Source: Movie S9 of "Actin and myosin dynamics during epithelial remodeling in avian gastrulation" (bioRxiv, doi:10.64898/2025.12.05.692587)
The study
The authors made transgenic quail lines reporting actin and myosin and film living embryos cultured outside the egg, to describe how epithelial cells of the epiblast behave during gastrulation.

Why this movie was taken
To follow the shape and fate of individual cells leaving the epiblast in two places. Stage HH 3 embryos express Myosin-tdTomato (magenta; myosin light chain, used here to see cell outlines) and were electroporated with cytoplasmic eGFP (green), which fills only some cells. Left column, labelled "Cell ingression": primitive streak. Right column, labelled "Apoptosis" ("cell extrusion" in the legend): epiblast away from the streak. Rows from top: merge, myosin, eGFP. White arrowheads mark the cells of interest at movie onset. No drug is mentioned. Confocal 3D time-lapse; whether the panels are projections or single planes is not stated. Clock in hour:min:sec, 00:00:00 to 01:57:00; the frame interval is not stated, and it is unsure whether the clock applies equally to both columns. Scale bar 5 µm.

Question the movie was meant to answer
How do the shape, the eGFP signal and the myosin signal of the marked cell change over time in each column, and do the two columns differ?

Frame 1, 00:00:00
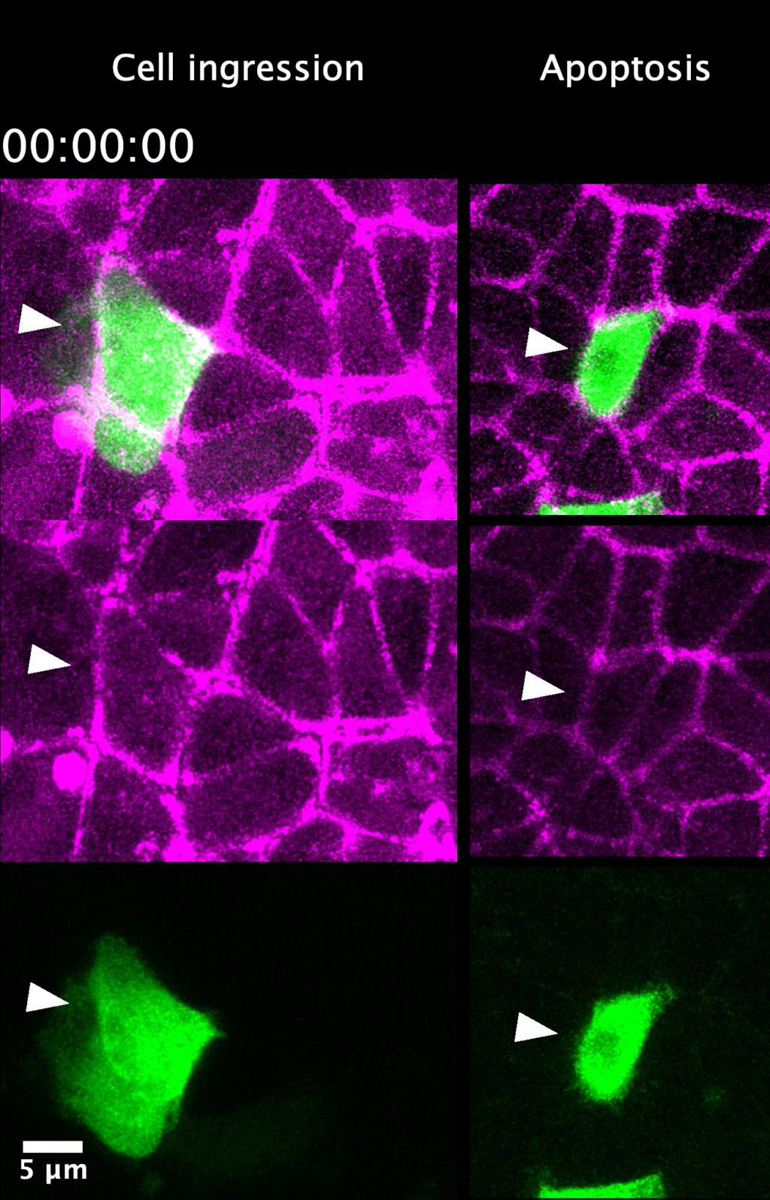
The epiblast is an epithelial sheet whose cells hold together at apical junctions, where actomyosin generates tension. At the primitive streak, cells normally constrict their apices, lose their epithelial attachments and move inward to form mesoderm and endoderm. Elsewhere, a dying cell can be expelled while its neighbours close the gap. Both routes remove a cell's apex from the sheet, so the movie asks whether shape, cytoplasm and myosin distinguish them. Myosin-tdTomato reports where myosin light chain accumulates, not contraction itself, and eGFP shows the cell body.

Both marked cells still occupy a place in the epithelium. The streak cell has a broad, angular outline bounded by myosin-rich junctions, so its apex is not yet strongly constricted. Its eGFP spreads past that outline beneath or beside adjacent cells, probably because the body is wider below the apex, though a second labelled cell could contribute. Around it, myosin forms thick, uneven junctional bands, some continuous across several cells, consistent with a tissue under active remodelling.

The cell away from the streak is compact and elongated, evenly filled apart from a slightly dimmer centre, without visible fragmentation or blebs. Myosin outlines it only thinly, with no contractile ring around it, so neither death nor expulsion is evident yet.

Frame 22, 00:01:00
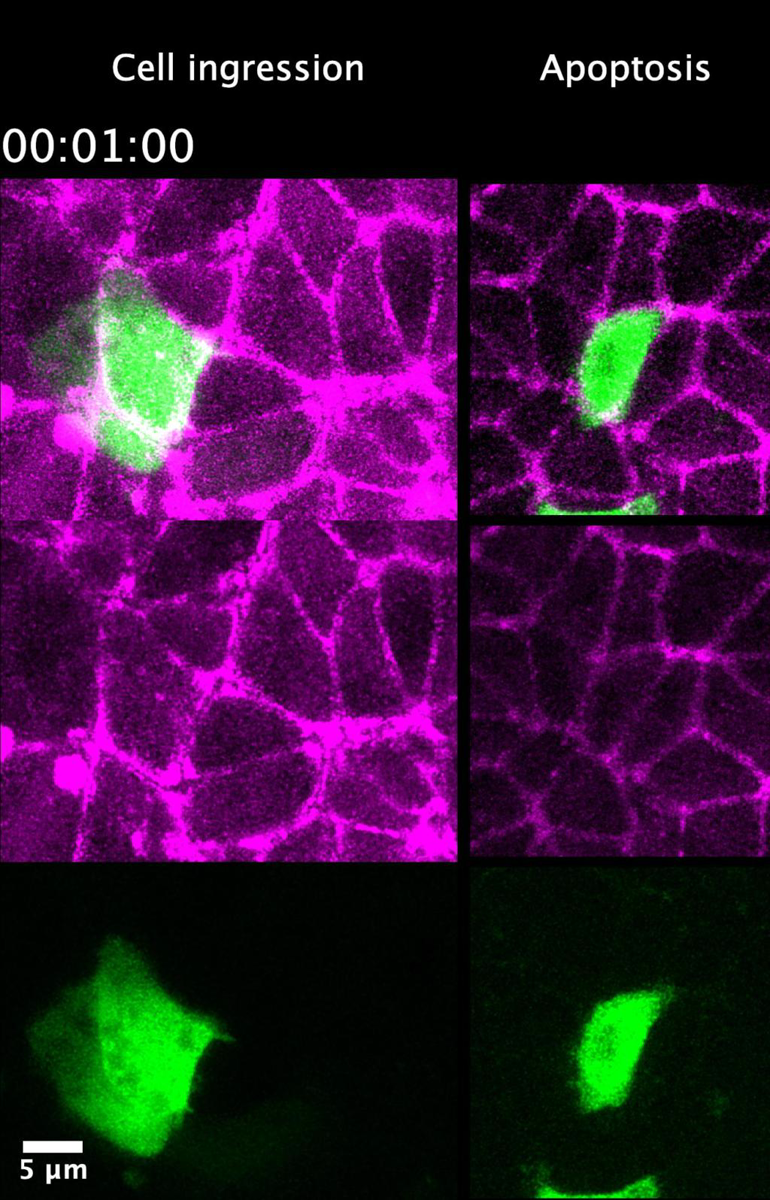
Both cells keep their place in the sheet over this minute, and neither has begun a clear exit. At the streak, the marked cell's body is more mobile than its apex. The faint eGFP lobe reaches farther beneath or beside the neighbouring cell, and a fine spike now projects from the corner where the cell meets a myosin-rich vertex. These could be small protrusions or membrane drawn out along a junction, but a slight focus shift could also reveal more of the body. The myosin outline still encloses nearly the same area. Its lower border looks more curved, too small a change to call apical constriction, while the surrounding junctional bands stay thick and fluctuate locally.

Away from the streak, the cell remains compact and intact. Its slightly dimmer centre, perhaps the nucleus, is fainter to the eye but still there, so nothing suggests that the nucleus has broken up. Without blebs, fragments or a myosin ring, there is still no visible sign of apoptosis or extrusion.

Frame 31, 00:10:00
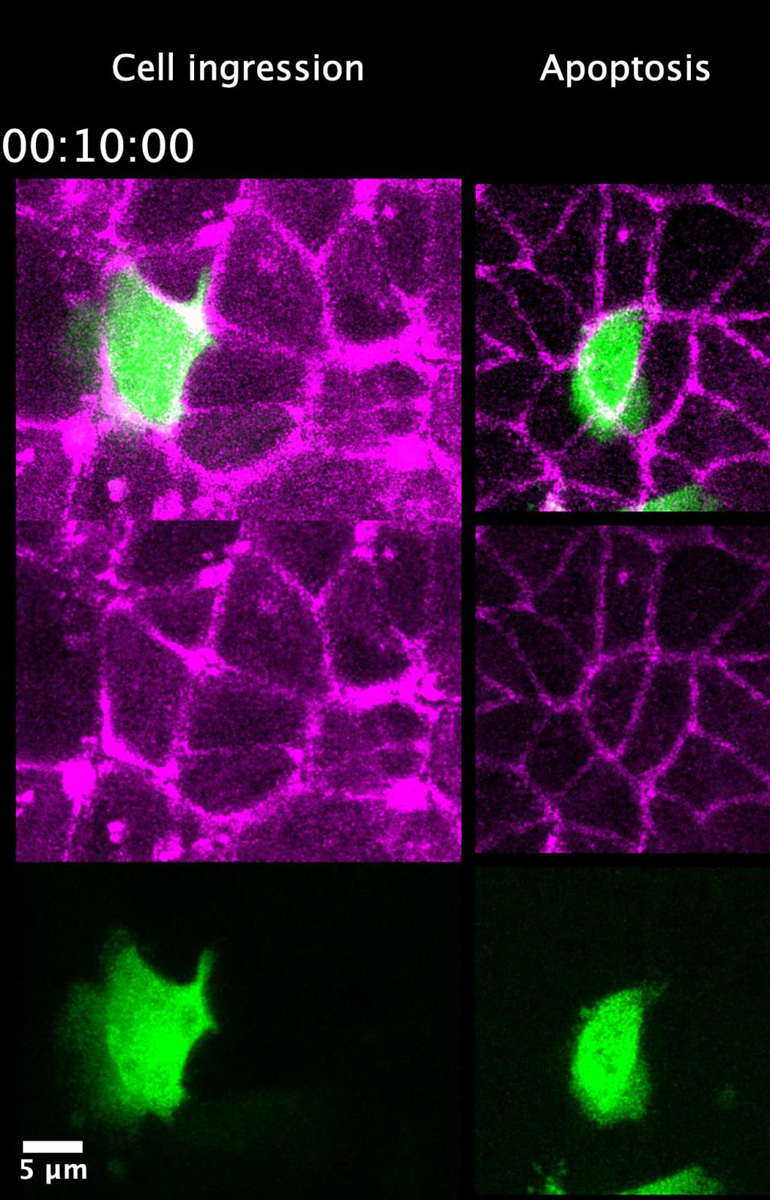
The streak cell is reshaping, but its apex has only begun to narrow. Its myosin outline is slimmer, with sides curving inward between pinned corners, as if junctional tension were pulling on its vertices. Thick myosin persists along one flank and at the vertex shared with its neighbours. From that vertex, the earlier fine spike has changed direction, forked and thickened into an arm along a cell border. This favours a real protrusion, or membrane drawn out by a moving junction, over a focus shift alone. Meanwhile the eGFP lobes beyond the outline have shrunk or dimmed, so the body is either pulling in or moving out of the imaged depth.

Away from the streak, myosin now traces the cell and its unlabelled neighbour as a rounded pair, but the line is no thicker than nearby junctions. Faint eGFP extends past the cell's lower border, probably body below the apex. Another labelled cell has also blurred, so focus may contribute. The cell shows no fragmentation, and extrusion has not visibly started.

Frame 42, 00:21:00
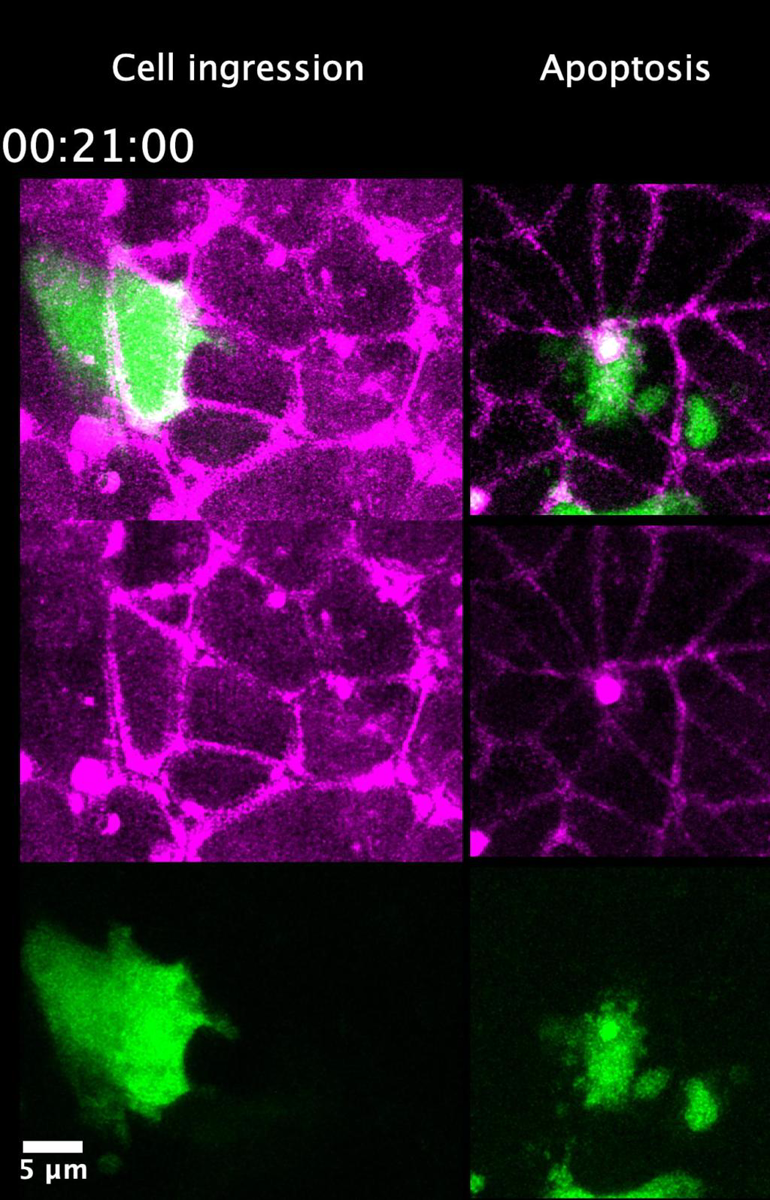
The two marked cells now part ways: the cell away from the streak dies and loses its place in the sheet, while the streak cell keeps an open apex. By 00:11, one minute after it looked intact, myosin fills the dying cell's whole apex as a dense meshwork, and that apex has already shrunk to a wedge. By 00:13 the myosin has condensed into a compact focus less than half that size. The body swells into blebs within the same minute, so which came first is unresolved. Pieces then separate and disperse, leaving dim, granular eGFP and scattered bodies, as expected of apoptotic fragmentation. Neighbouring junctions converge on the focus like a rosette, so the gap closes without a visible hole. Because the myosin first filled the cell's own apex, the focus is probably largely the cell's own contracted cortex, though the marker cannot exclude a share from the neighbours.

At the streak, the apex is only slightly narrower and still angular. The body instead spreads a broad eGFP lobe past its myosin-rich flank, probably beneath a neighbour, so the earlier shrinkage was temporary. Fine spikes extend and retract within minutes, supporting active protrusion by an intact, living cell.

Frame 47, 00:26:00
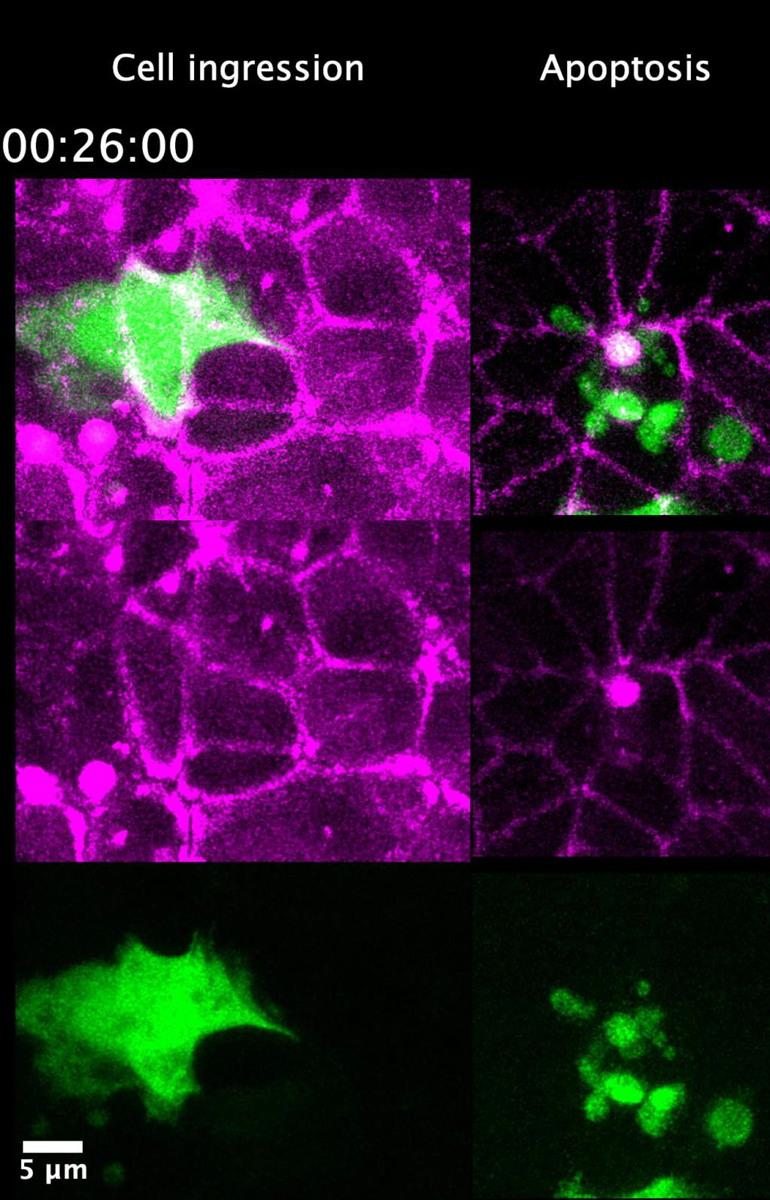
The dying cell is finishing its fragmentation, while the streak cell, intact, sends a long process between or beneath its neighbours. Away from the streak, the granular eGFP mass resolves over about five minutes into separate rounded bodies, as expected when apoptotic blebs pinch off. Several lie within the outlines of surrounding cells, so they could be under the sheet or engulfed; without depth, the movie cannot decide. The neighbours' junctions now meet at a small vertex of their own, and the compact myosin focus sits just beside it, coinciding with a round eGFP body. This strengthens the case that the focus is the dying cell's own myosin-rich remnant, no longer part of the closing junctions.

At the streak, the spike shortens briefly, then roughly doubles its reach along a neighbour's border before its base widens into a web. This probably reflects actin-driven exploration before detachment. The myosin-bounded apex tapers and by now has lost about a third of its starting area, but it stays wide open, so the body is moving well ahead of apical closure.

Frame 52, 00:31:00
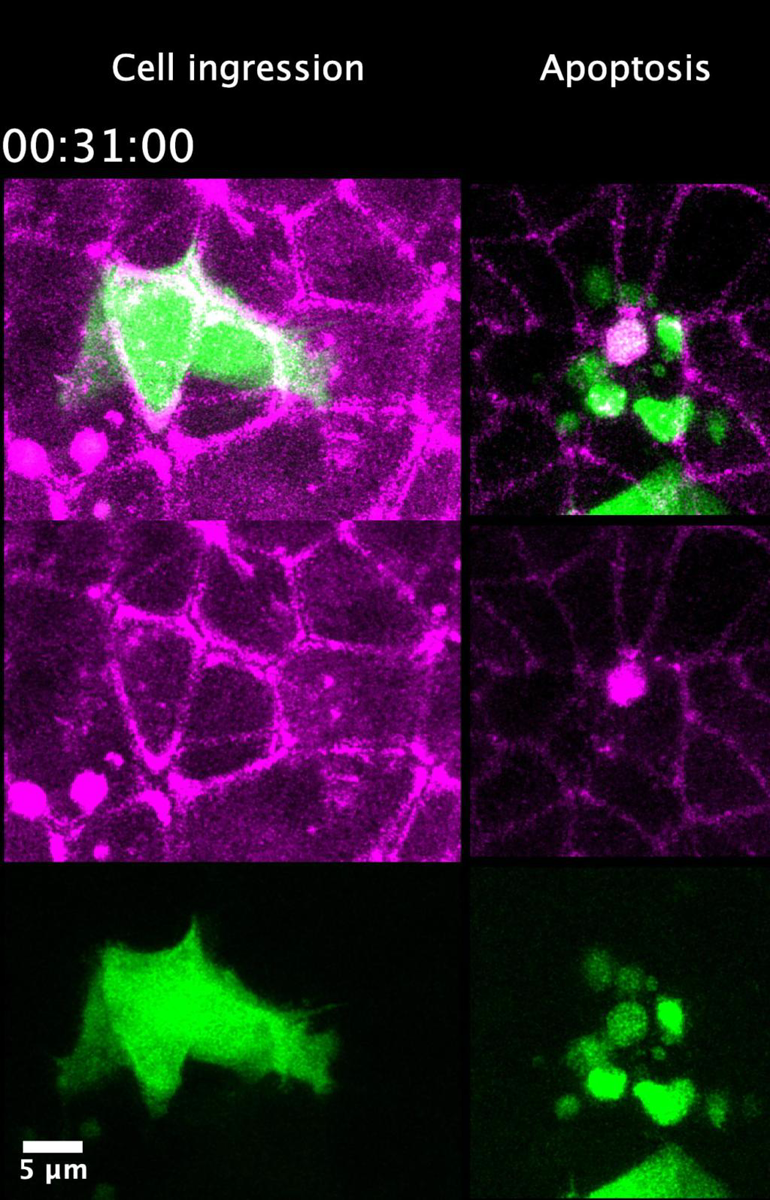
The streak cell is shifting its body from one side of its apex to the other, still without closing that apex. Over five minutes the broad eGFP lobe on one flank steadily retracts, while the opposite process thickens from a spike into a wide sheet. By 00:31 its ragged tip has crossed the neighbour's far junction, so the process probably lies beneath or over that cell rather than only along its border. A second, faint lobe spreads and withdraws within about three minutes, consistent with exploratory protrusion. The pairing suggests coordinated retraction and advance, though some body could have moved in depth. The apex becomes a triangle, tapering at one end but broadening at the other; its myosin border sharpens without clear loss of area.

Away from the streak, apoptotic bodies remain scattered and shift from minute to minute; an isolated one fades, by degradation or by leaving the imaged depth. The myosin-rich remnant persists, slightly larger, in a sheet that shows no gap.

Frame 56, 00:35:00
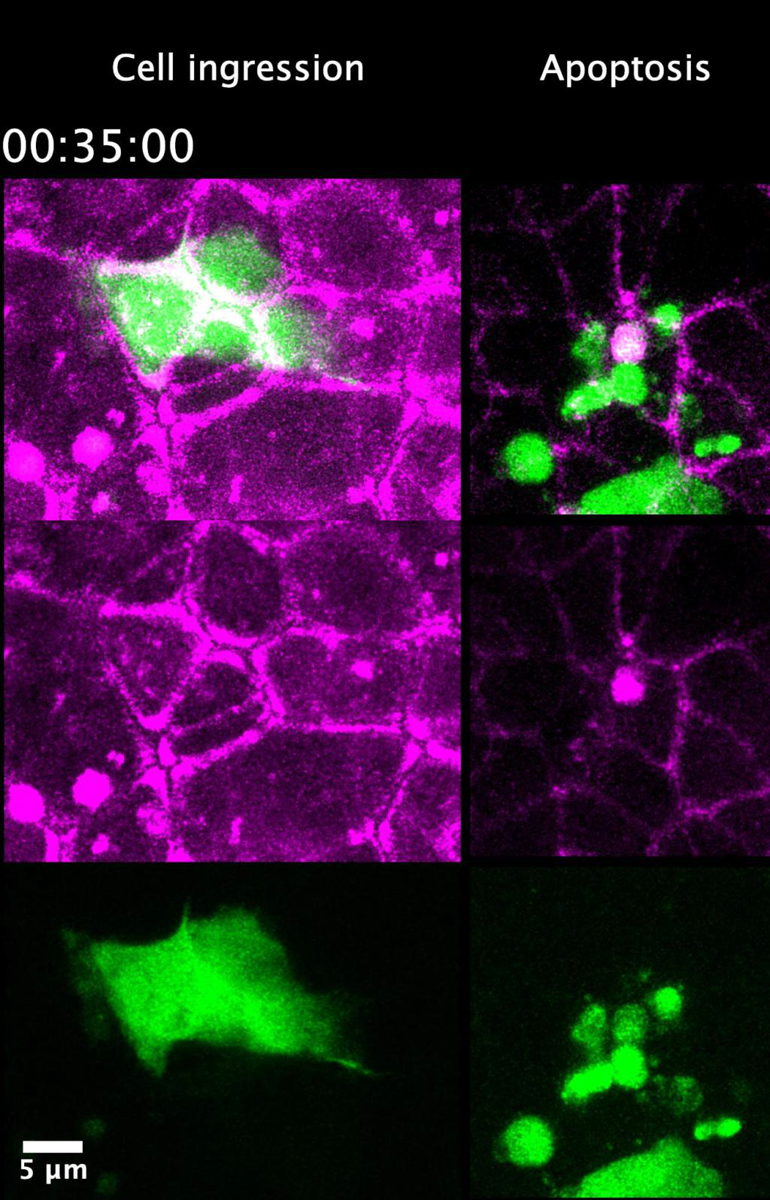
The streak cell reshapes its apex while its small neighbours, rather than the cell itself, lose apical area. Its triangular apex shortens by about a fifth as the lower vertex is drawn up toward the opposite border, but it broadens there, so its area hardly falls. The two small neighbours on its inner flank lose roughly a third of their joint area over these four minutes, closing ahead of the marked cell. Thick myosin lines the border above them and the flank they share with it, so junctional tension is a plausible driver. The old lobe thins to a ragged fringe, the wide sheet narrows toward a thin fibre along a junction, and a new, briefly ragged-edged lobe spreads within about two minutes across another neighbour's outline. This weakens my reading of a one-way body shift; the cell is probably probing several directions beneath the sheet. A myosin focus also appears inside an adjacent cell and persists, perhaps medial apical actomyosin.

Away from the streak, the apoptotic bodies regroup around the slightly smaller myosin remnant, which now lies inside a neighbour's outline, clearly apart from the vertex where the junctions meet. A large round body appears around 00:34, probably entering the imaged depth or carried inside a neighbour. The surrounding junctions stay closed.

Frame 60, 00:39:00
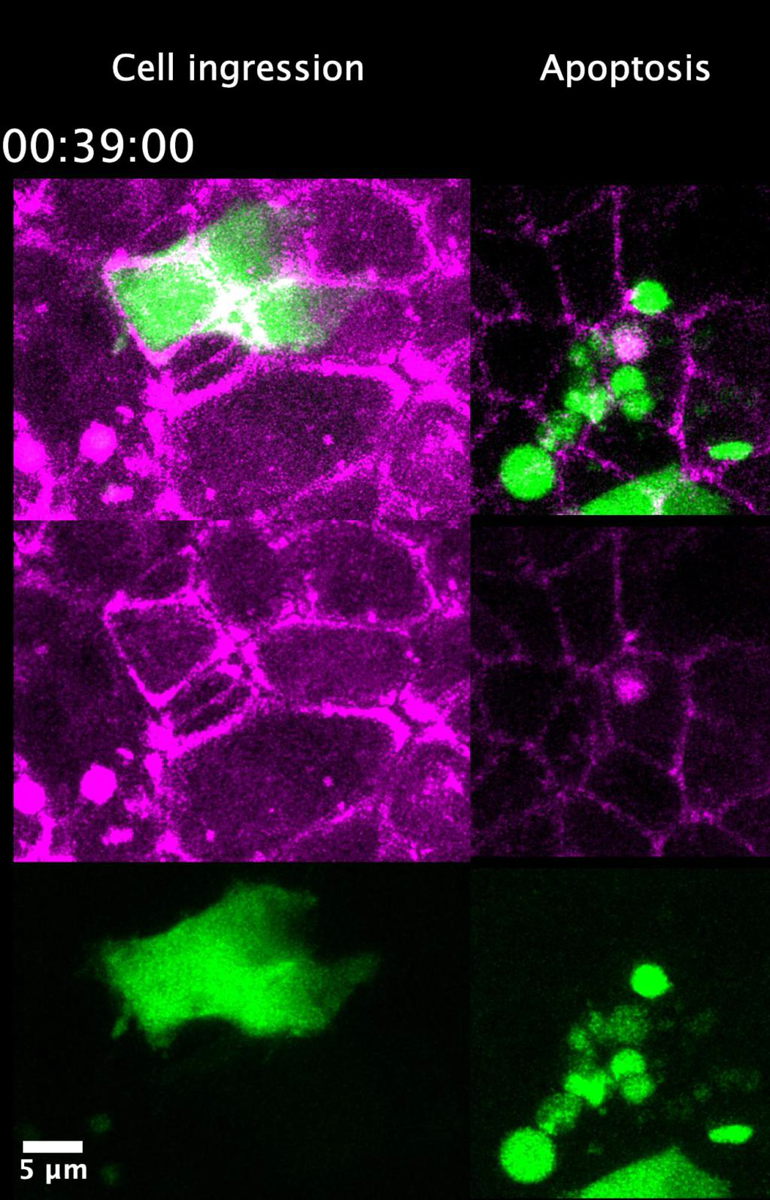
The streak cell remodels its apex without shrinking it, while the two small neighbours beside it come close to closing. Its triangular outline becomes a sharp-edged quadrilateral with its area held, so this reshaping is not yet committed closure. Meanwhile the myosin-rich junctions on its inner flank draw together into a compact node by 00:38–00:39, and the paired neighbours, whose joint area roughly halves again, are pressed into narrow slits. Tension is probably shortening these contacts, and the pair may be ingressing first. The medial myosin focus in the adjacent cell is gone by 00:37, so it was transient, perhaps a contractile pulse. Below, the thin fibre retracts as a broad, ragged eGFP lobe spreads in its place, and the opposite lobe persists.

Away from the streak, between 00:35 and 00:36, the myosin remnant dims and shrinks inside the neighbour's outline as the apoptotic bodies string out, consistent with engulfment or a position beneath the sheet. Nothing at all then changes through 00:39, because this column's last frame is held from 00:36; the fragments cannot be said to have stabilised.

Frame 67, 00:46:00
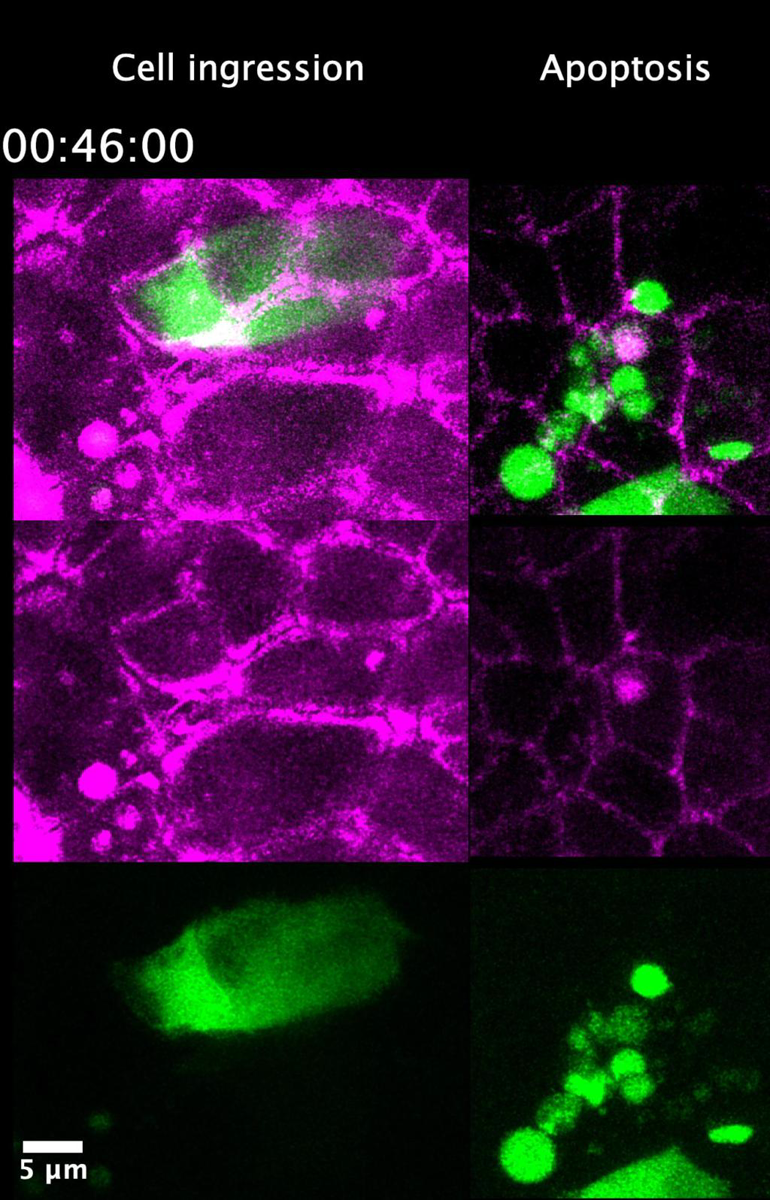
The streak cell stops probing in several directions and commits its body, at least for now, to one side beneath its neighbours. By 00:42 the spike at its outer corner is gone and the two ragged lobes have rounded into one smooth lobe. This lobe then sends out a pointed tip by 00:44 and widens by 00:45–00:46 into a broad body several micrometres longer, crossing the junctions of at least two neighbours. The eGFP is fainter inside those neighbours' outlines, as expected of a thin layer beneath them, and also recedes from the apex's outer corner, so cytoplasm is probably flowing inward.

The myosin node thickens until about 00:42, then spreads along the apex's lower border as the slit left by the two small neighbours disappears. They have probably closed their apices ahead of the marked cell, although the junctions also blur; in the mouse streak, about half of ingressing cells leave in pairs or small groups (PMC10171865). The streak cell's apex is flatter and modestly smaller, but open.

The other column is still held on its last frame.

